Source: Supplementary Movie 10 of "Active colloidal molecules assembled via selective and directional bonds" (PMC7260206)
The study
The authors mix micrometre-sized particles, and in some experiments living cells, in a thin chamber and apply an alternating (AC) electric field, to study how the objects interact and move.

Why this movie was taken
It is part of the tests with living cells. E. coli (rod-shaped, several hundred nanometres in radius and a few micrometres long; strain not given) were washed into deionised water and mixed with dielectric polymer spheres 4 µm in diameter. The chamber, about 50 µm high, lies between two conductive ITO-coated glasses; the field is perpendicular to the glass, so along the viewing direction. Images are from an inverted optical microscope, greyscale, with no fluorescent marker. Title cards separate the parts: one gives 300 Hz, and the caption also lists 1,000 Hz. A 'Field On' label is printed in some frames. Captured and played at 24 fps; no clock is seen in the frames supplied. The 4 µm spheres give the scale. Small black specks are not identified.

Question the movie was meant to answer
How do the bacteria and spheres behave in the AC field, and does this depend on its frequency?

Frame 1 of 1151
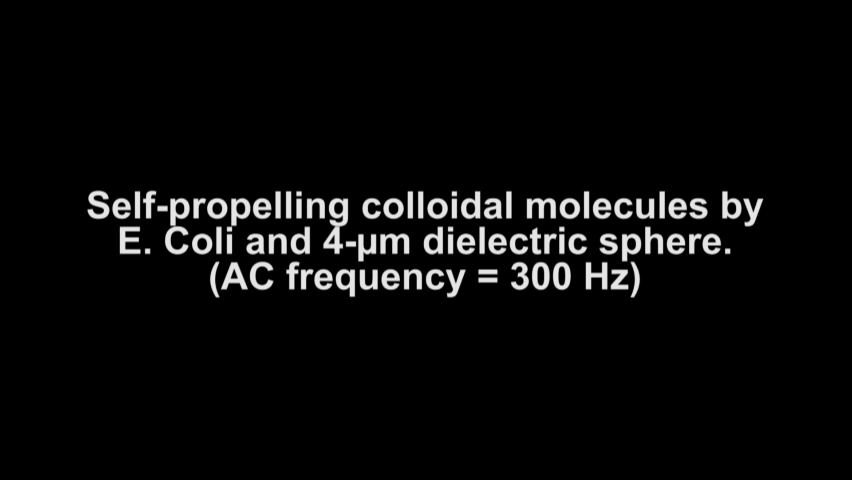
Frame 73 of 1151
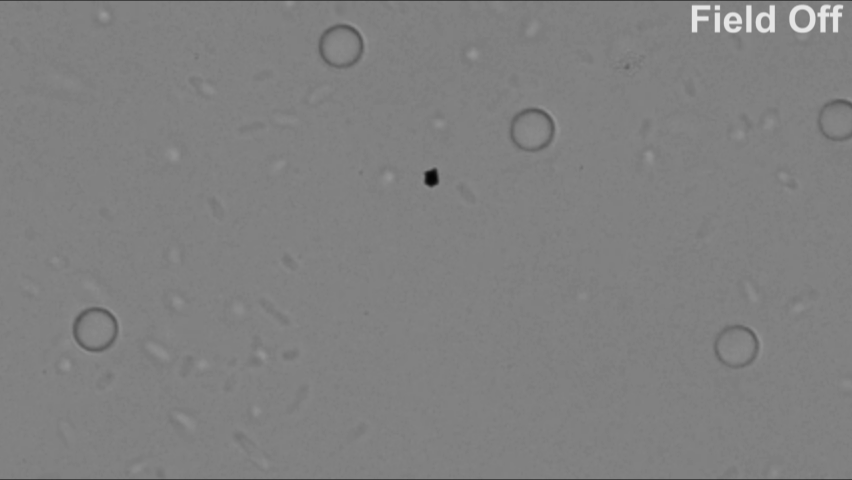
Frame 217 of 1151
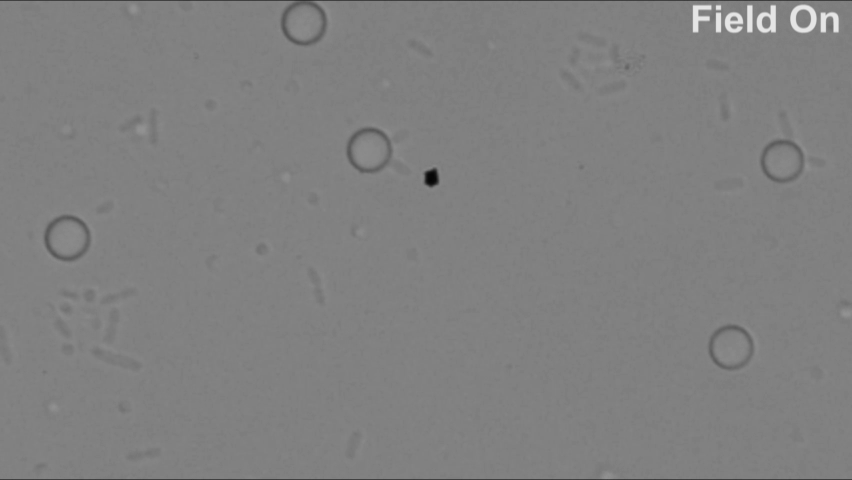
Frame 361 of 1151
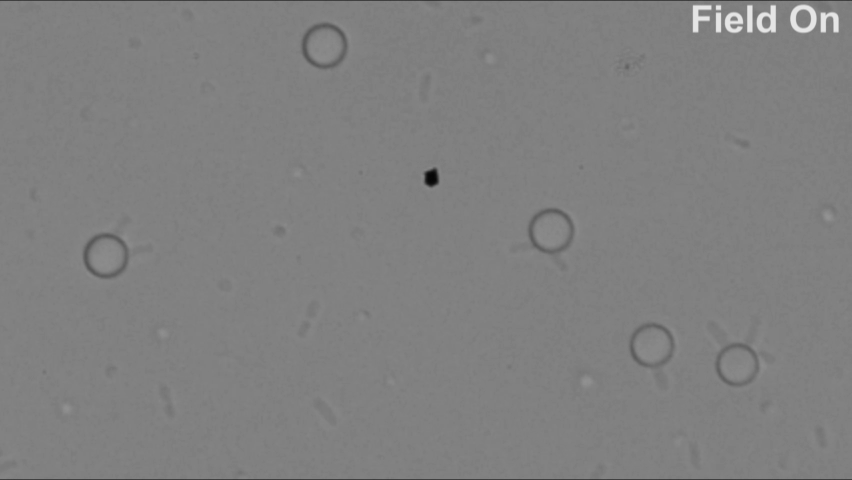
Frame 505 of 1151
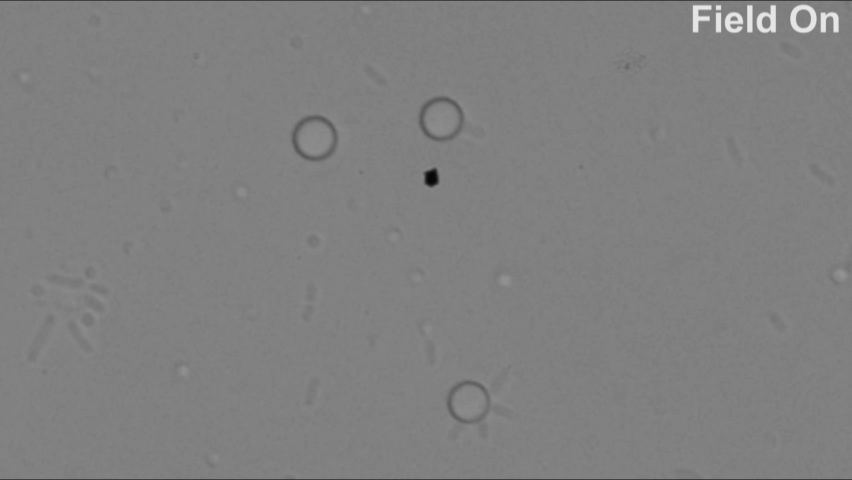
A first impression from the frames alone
A trio of rods with no sphere travels about as fast as the cell-sphere units. Seen: a compact group of about three rods, not present as a group at frame 165, appears by frame 197. It then moves steadily by roughly 25 µm in 5.5 s, about 3-7 µm/s, while its internal shape changes from a T to an inverted V. The middle sphere stays well over 10 µm away and follows a different line. The notes do not mention it. Inference: a minimal all-bacterial motor of only a few cells may exist, perhaps driven by unequal flows around members of different length, tilt or height. Swimming by one member is another explanation.

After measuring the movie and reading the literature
Bacteria without a sphere travel as a unit
In one case in a 300 Hz electric field, two flat-lying bacteria attached to a bright spot that is probably an upright bacterium, and the group travelled about 26 micrometres in 5.6 seconds, as fast as a nearby plastic sphere carrying two bacteria.

What could not be tested comes first: the field stays on throughout the run, and there are no immotile cells, focus series or tracers. The motion is seen; its cause is inferred.

The paper shows lying E. coli docking under a 4 µm sphere and pushing it when a 300 Hz field is on. The first reader saw a group of bacteria travelling with no sphere. One such group is real, but it is two dark, flat-lying rods held against one bright round spot.

Its history is visible. Before the field, the bright body wobbles in place as a comet shape. When the field comes on at frame 143 it becomes round, as a rod would if it stood up. A nearby rod docks at about 147 and the pair moves off at once. A longer, constricted rod joins at 195-199. The three then cover 26.2 µm in 5.6 s, 4.7 µm/s, almost straight, against 4.5 µm/s for the middle sphere with two cells. Before the field the core moved at about 1 µm/s; mean field-on drift is 0.8 µm/s or less.

The one-rod stage says most. The pair turns through some 210°, and its velocity stays within about 9° of the line from rod to core, but lies 67° from the rod's own axis. Shifting the velocities in time destroys the match. This argues against rod swimming and against drift, in this one unit.

Much else does not support a general rule. The three-body stage is too straight to test (31°, null 26°). Of two other pairs tested, one is suggestive and one fails (30° against 38°, 49° against 47°). Across 19 other bright tracks asymmetry does not predict speed, and within four tracks speed is similar with and without detected contact. Bright spots with no rod run at 2.2 µm/s, so the core may tow the rods instead of being pushed.

The paper says all bacteria lie down at 300 Hz, and calls only yeast-E. coli units purely biological. I found no all-E. coli mover in the text read, Fig. 6, or the supplement and review passages searched. In Movie 12 none was noticed by eye. At 1,000 Hz standing cells are slow.

The mechanism is not new: assembly-driven propulsion in electric fields is reviewed, and the closest paper, on clusters of dimers, could not be opened. I call this a new case of a known kind, resting on one unit. A decisive test would use immotile cells, switch the field off mid-run, and focus through the core.

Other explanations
1. The core propels itself and tows the rods (about 0.25). For: bright spots without rods run at ~2-3 µm/s, some steadily; speed with and without detected contact is similar within four tracks; a towed rod would also sit behind. Against: the trio is about twice the typical speed, and this core did not run before docking, though only ~4 field-on frames exist before docking. Not excluded; both causes may add.
2. Swimming by a member rod (about 0.07). Against: velocity is 67° from the rod's long axis in the one-rod stage (1 unit); no swimmer among linked field-off tracks (linking would miss very fast ones). For: in tracks 14 and 52 the rod trails roughly end-on (rod-velocity 27°, 34°), so those pairs cannot exclude it. No immotile control.
3. Background flow or pull by spheres (about 0.08). Against: drift 0.8 µm/s or less, neighbours move in other directions, the pair turns ~210°. Could steer the straight leg.
4. The core is debris or another particle, not a cell (about 0.2, overlapping with 1 and the main account). For: no stain. Against: elongated wobbling shape before field-on, round after; similar spots at 1,000 Hz are standing rods (supplied frames).
5. Chance crossing of different rods: excluded by frame-by-frame identity over ~140 frames.

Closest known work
Nearest opened: PMC7260206 (source paper). Same mechanism and movie, with a 4 µm sphere or yeast cell as core. Left as new: one observed unit with neither sphere nor yeast, probably with an upright bacterium as core.
PMC8928473 (Langmuir review, 2022; opened by searched passages): says assembly-driven propulsion works in electric fields, citing the PNAS paper below, and lists Ma et al., PRL 2015 (dimers propelled by broken EHD symmetry); its bacterial case is a cyanobacteria chain, not a self-propelled all-bacterial unit.
PMC4443365 (Ma, Wang, Wu and Wu, PNAS 2015, chiral colloidal clusters): tried, not in the open collection, NOT read. From memory, a lead only: asymmetric synthetic dimers in a perpendicular AC field form clusters with a standing central dimer and lying petals. That would be the direct synthetic counterpart.
PMC10558450 (abstract opening only): unequal silica dimers propelled in AC fields by a related flow; no cells.
PMC11440515 (abstract opening only): colloidal molecules with an active core and AC repulsion between ligands; no cells.

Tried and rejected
Chance crossing, spliced frames, bulk drift and rod swimming were tested and rejected or made unlikely for the one unit. A general law that rod contact or dark-side asymmetry sets the speed of bright spots was tested and not supported (rho 0.15, 19 tracks). Pooled one-rod frames have a higher median speed (3.7 against 2.2 µm/s), but they come from few, non-independent tracks and the difference is not seen within tracks. Some automatic 'pairs' were only the dark halo of a bright spot and were discarded after viewing. A first sphere detector missed most spheres and was replaced. One script failed on an edge crop and was rerun.

